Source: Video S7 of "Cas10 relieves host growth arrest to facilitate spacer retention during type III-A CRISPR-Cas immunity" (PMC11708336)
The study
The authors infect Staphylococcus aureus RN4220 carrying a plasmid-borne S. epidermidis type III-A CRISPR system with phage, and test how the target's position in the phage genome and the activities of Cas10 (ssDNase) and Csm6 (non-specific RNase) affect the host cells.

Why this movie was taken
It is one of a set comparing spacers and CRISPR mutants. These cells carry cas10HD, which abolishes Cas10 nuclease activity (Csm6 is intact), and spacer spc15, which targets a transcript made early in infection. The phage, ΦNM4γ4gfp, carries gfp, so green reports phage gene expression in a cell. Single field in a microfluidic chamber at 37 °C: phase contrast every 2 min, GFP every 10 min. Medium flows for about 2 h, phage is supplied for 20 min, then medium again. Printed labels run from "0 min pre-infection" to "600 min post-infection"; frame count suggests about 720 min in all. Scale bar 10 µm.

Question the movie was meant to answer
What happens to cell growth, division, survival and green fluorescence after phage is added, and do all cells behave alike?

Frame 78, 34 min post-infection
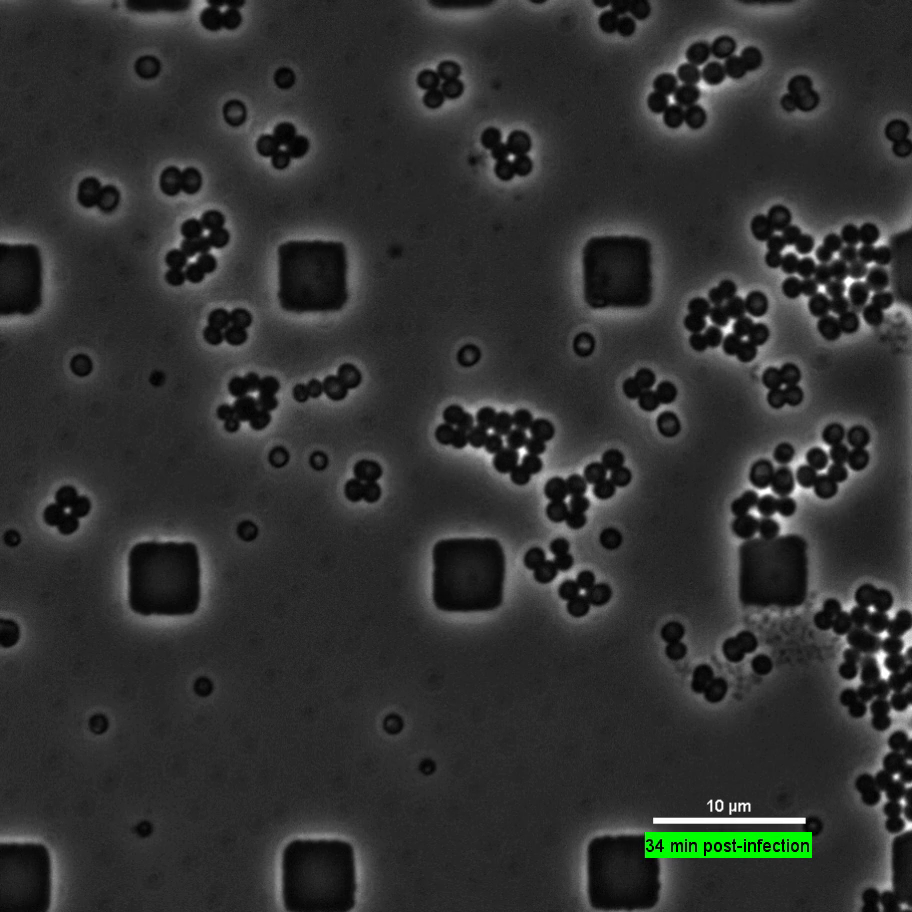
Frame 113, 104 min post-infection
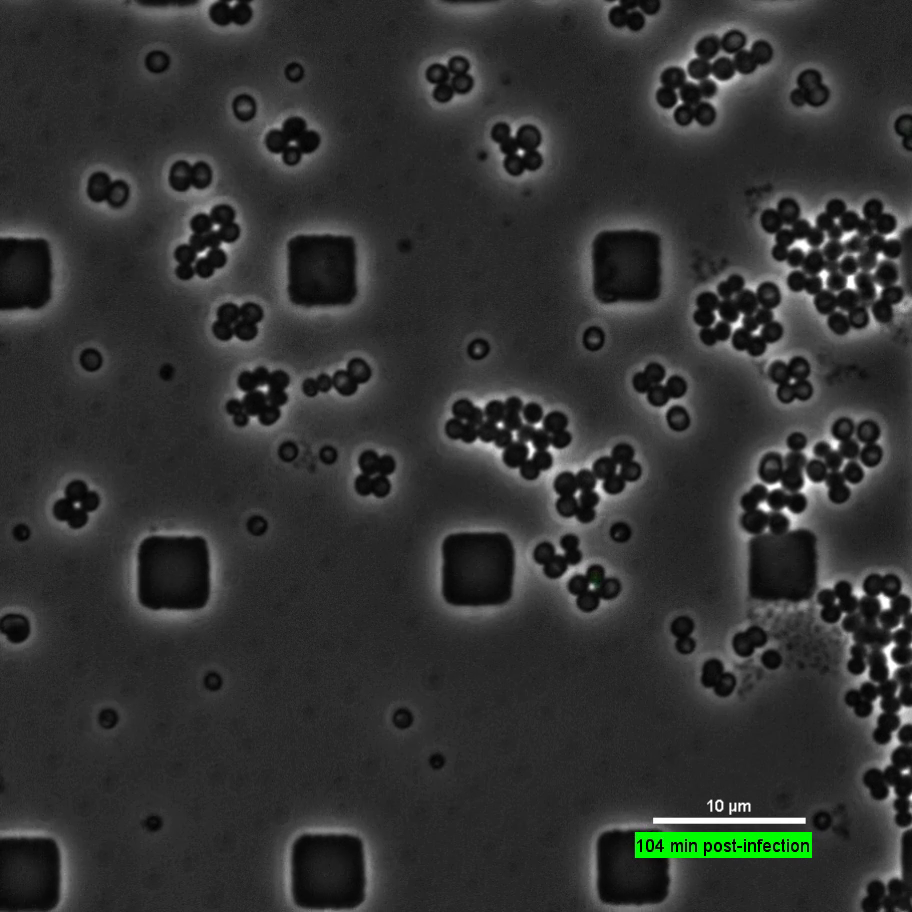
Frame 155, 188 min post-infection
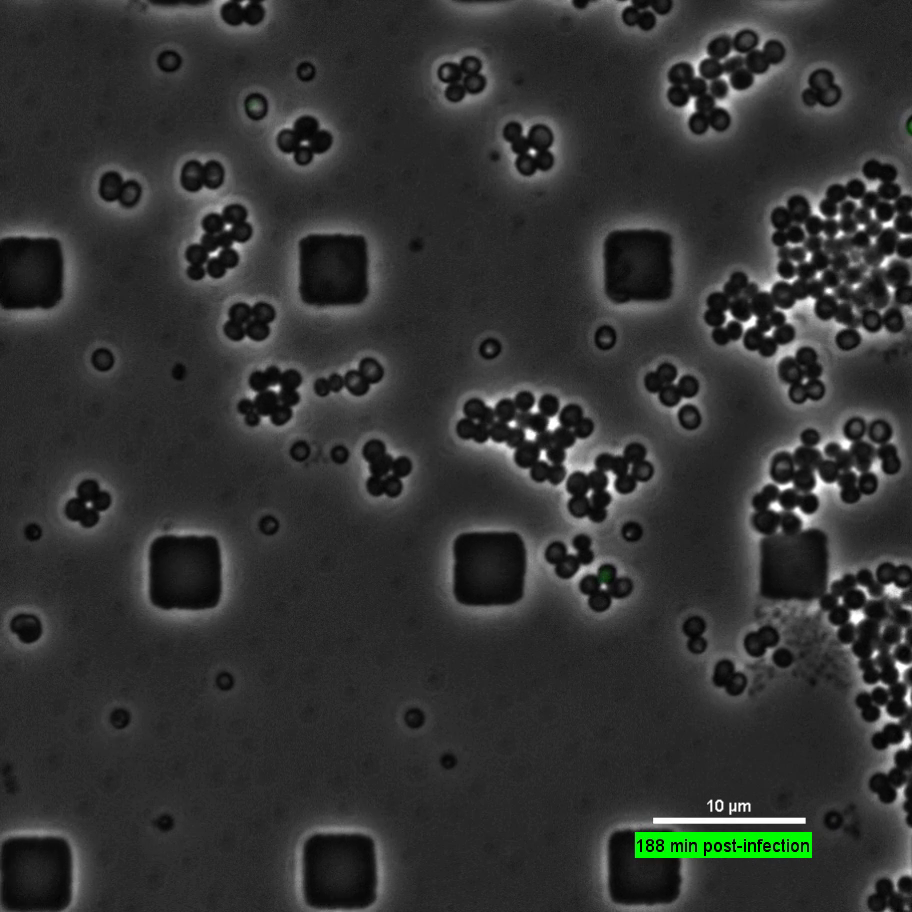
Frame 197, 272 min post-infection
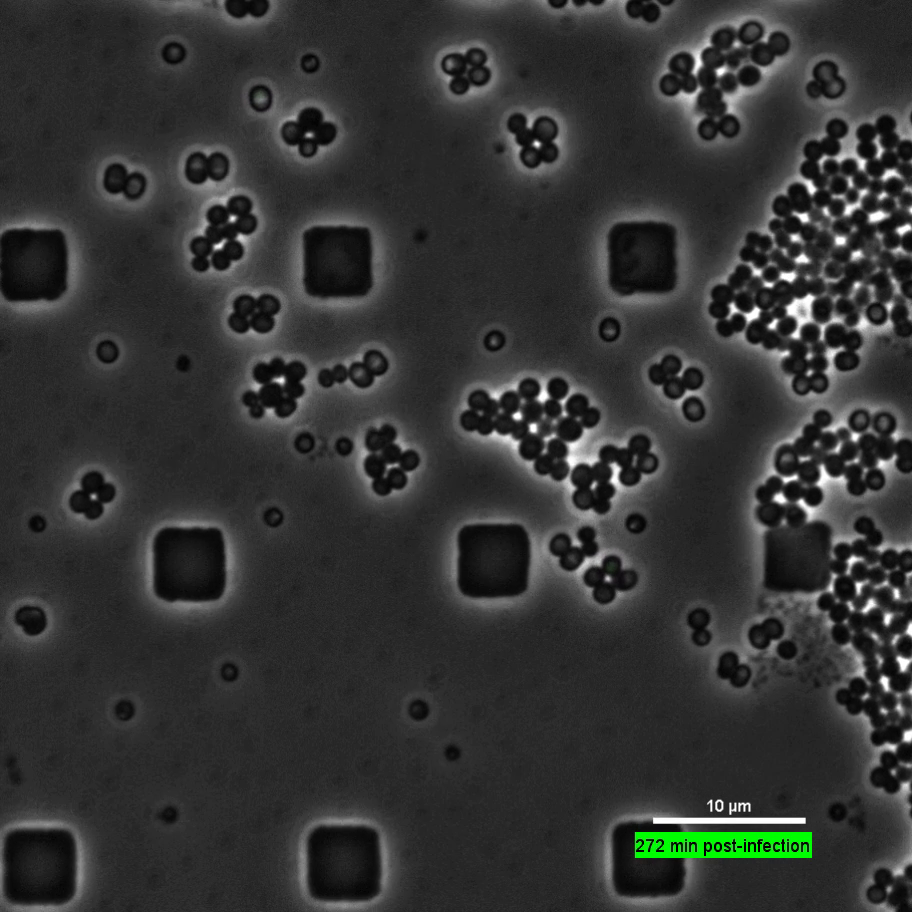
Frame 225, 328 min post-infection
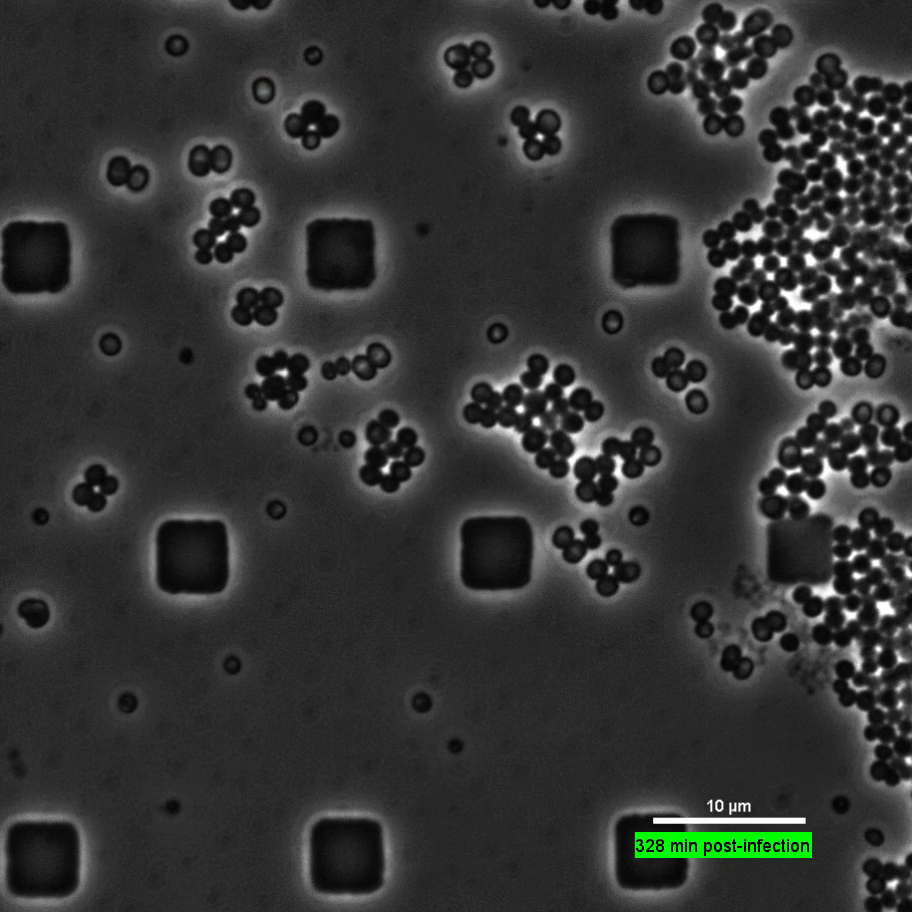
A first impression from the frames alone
A recovering lineage grows too slowly early on to come from even one untouched cell. Seen: four cells at 34 min, four or barely more at 104 min, about six at 188, about eight at 272, about twenty at 442, then faster gain (about ten cells between 500 and 554 min). Counts are by eye. Arithmetic: one unaffected cell dividing every 50-80 min, the pre-phage range, from 34 to 272 min would leave roughly 8-27 descendants, plus three arrested sisters, so about 11-30 cells. About eight were seen. Inference: this lineage probably paused or was slowed and then recovered, so simple escape from infection fits poorly. The upward-curving growth also fits a small dividing subset among permanently arrested siblings better than all members cycling slowly. With cas10HD the cell cannot clear phage DNA with Cas10, so recovery would need another way to lose or silence it.

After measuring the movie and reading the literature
One of four sister cells kept growing
In the one cluster tracked, three of four neighbouring bacteria stopped growing after phage and stayed flat for the 3.5 hours measured, while one kept enlarging and its line divided about every 100 minutes with no long pause seen, so this slow regrowth does not need a cell that stopped and recovered; whether that cell was ever infected was not tested.

What could not be tested comes first. There is no mock infection of this strain and no phage-DNA label, and infected spc15/cas10HD cells do not turn green. Whether the regrowing cell was ever infected is therefore open. The evidence is one cluster of four cells.

The first reader saw this cluster regrow too slowly to come from one untouched cell, and inferred a pause followed by recovery. Tracking supports the counts but shows no long pause.

On drift-corrected sheets there are four cells at about 50 min, five at 150, six at 190, seven at 276, nine at 290, ten at 346 and about sixteen at 442. By eye, every new cell up to 346 min descends from one of the four, the upper-left cell, at intervals of about 98, 44, 124, 90, 100 and 65 min. The other three were not seen to divide up to about 380 min.

Area agrees. The upper-left line grows from 267 px at 52 min to 537 at 148 and 1018 at 268, while three of three siblings stay flat or shrink. Its mother gains 28, 28 and 26 px in successive 20-min steps spanning phage addition, whereas the neighbouring pair stops at about 20 min.

Some measurements go the other way. The line is nearly flat from 64 to 76 min and slow from 208 to 256 min, and whole-group area is flat from 210 to 250 min. From 20 to 48 min the cell is hidden inside its undivided mother. Its pace is below the field's pre-phage median of 70.5 min. A stall under about 20-30 min, or mild slowing, remains possible.

The reader's arithmetic assumed a 50-80 min cycle. This group doubled in 121 min before phage, slowest of 18 groups. One cell born at 48 min and cycling at 100 min, plus three arrested siblings, predicts 7.7 cells at 272 and 18.3 at 442 min, close to the counts. Count fits alone do not decide between models. The reader's other inference, a small dividing subset among arrested siblings, is supported in this cluster.

S8 and S9 show mixed growing and static cells by eye, uncounted; green bleed-through in S9 prevents calling its growing cells uninfected. The paper reports the stall in this movie, argues that most survivors avoided infection, and reports regrowth of some sorted spc47/cas10HD cells. What is left as new is the timing of a single lineage.

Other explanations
(1) UL was infected, stalled, recovered. Needs a flat stretch after 20 min. T shows none, but a UL stall at 20-48 min could be masked by UR growing inside T, and 64-76 min is nearly flat. ~10%.
(2) UL was infected or stressed and only slowed. Fits 100 min against a 70.5-min field median and the slow 208-256 min stretch; against it, group and ancestor were slower still before phage (121 and ~329 min). Needs a mock movie of this strain; none among the movies listed. ~15%.
(3) All four cycle slowly: against, 3 of 4 cells flat for >200 min, though count fits alone would allow it (SSR 5.4 vs 3.4).
(4) Tracking or frame artefact: pillar match 0.95-0.99 in sampled frames, no repeated consecutive frames; watershed borders move tens of px between UL and UR. A few per cent.
(5) Local site or lag effects on pace: compatible with the main reading, untested.

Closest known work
Nearest and only paper opened: PMC11708336 (source). Same: arrest of infected cells, survivors thought to have avoided infection, some regrowth without Cas10 nuclease. Left as new: only the timing of one lineage (1 cluster, 4 cells). Not opened, search openings only: PMC10888962 (its preprint); PMC6892833 (type I-F abortive infection, other system); PMC9762709 (housekeeping nucleases in type III-A, relevant only if recovery were real). A Listeria Cas13 study on relief of arrest by restriction is cited in the source Discussion; my search did not retrieve it.

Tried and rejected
Field-wide dark area: threshold shifts with pale cells and bright gaps; not used. First watershed seeds misplaced, redone. Backward tracking of T leaked after frame 47, replaced in a check, where one lower seed captured nothing, so only the pair total is used. Right-colony cover merged and flattened, so I have no post-phage cycle time for other escapers. S9 as proof that growing cells are uninfected: expanding cells are dim green early, next to saturated neighbours, so bleed-through and weak infection cannot be told apart; dropped as evidence. S1 stall is by eye only, so it is not a measured control; the measured control for arrest is the S7 lower pair and three siblings.

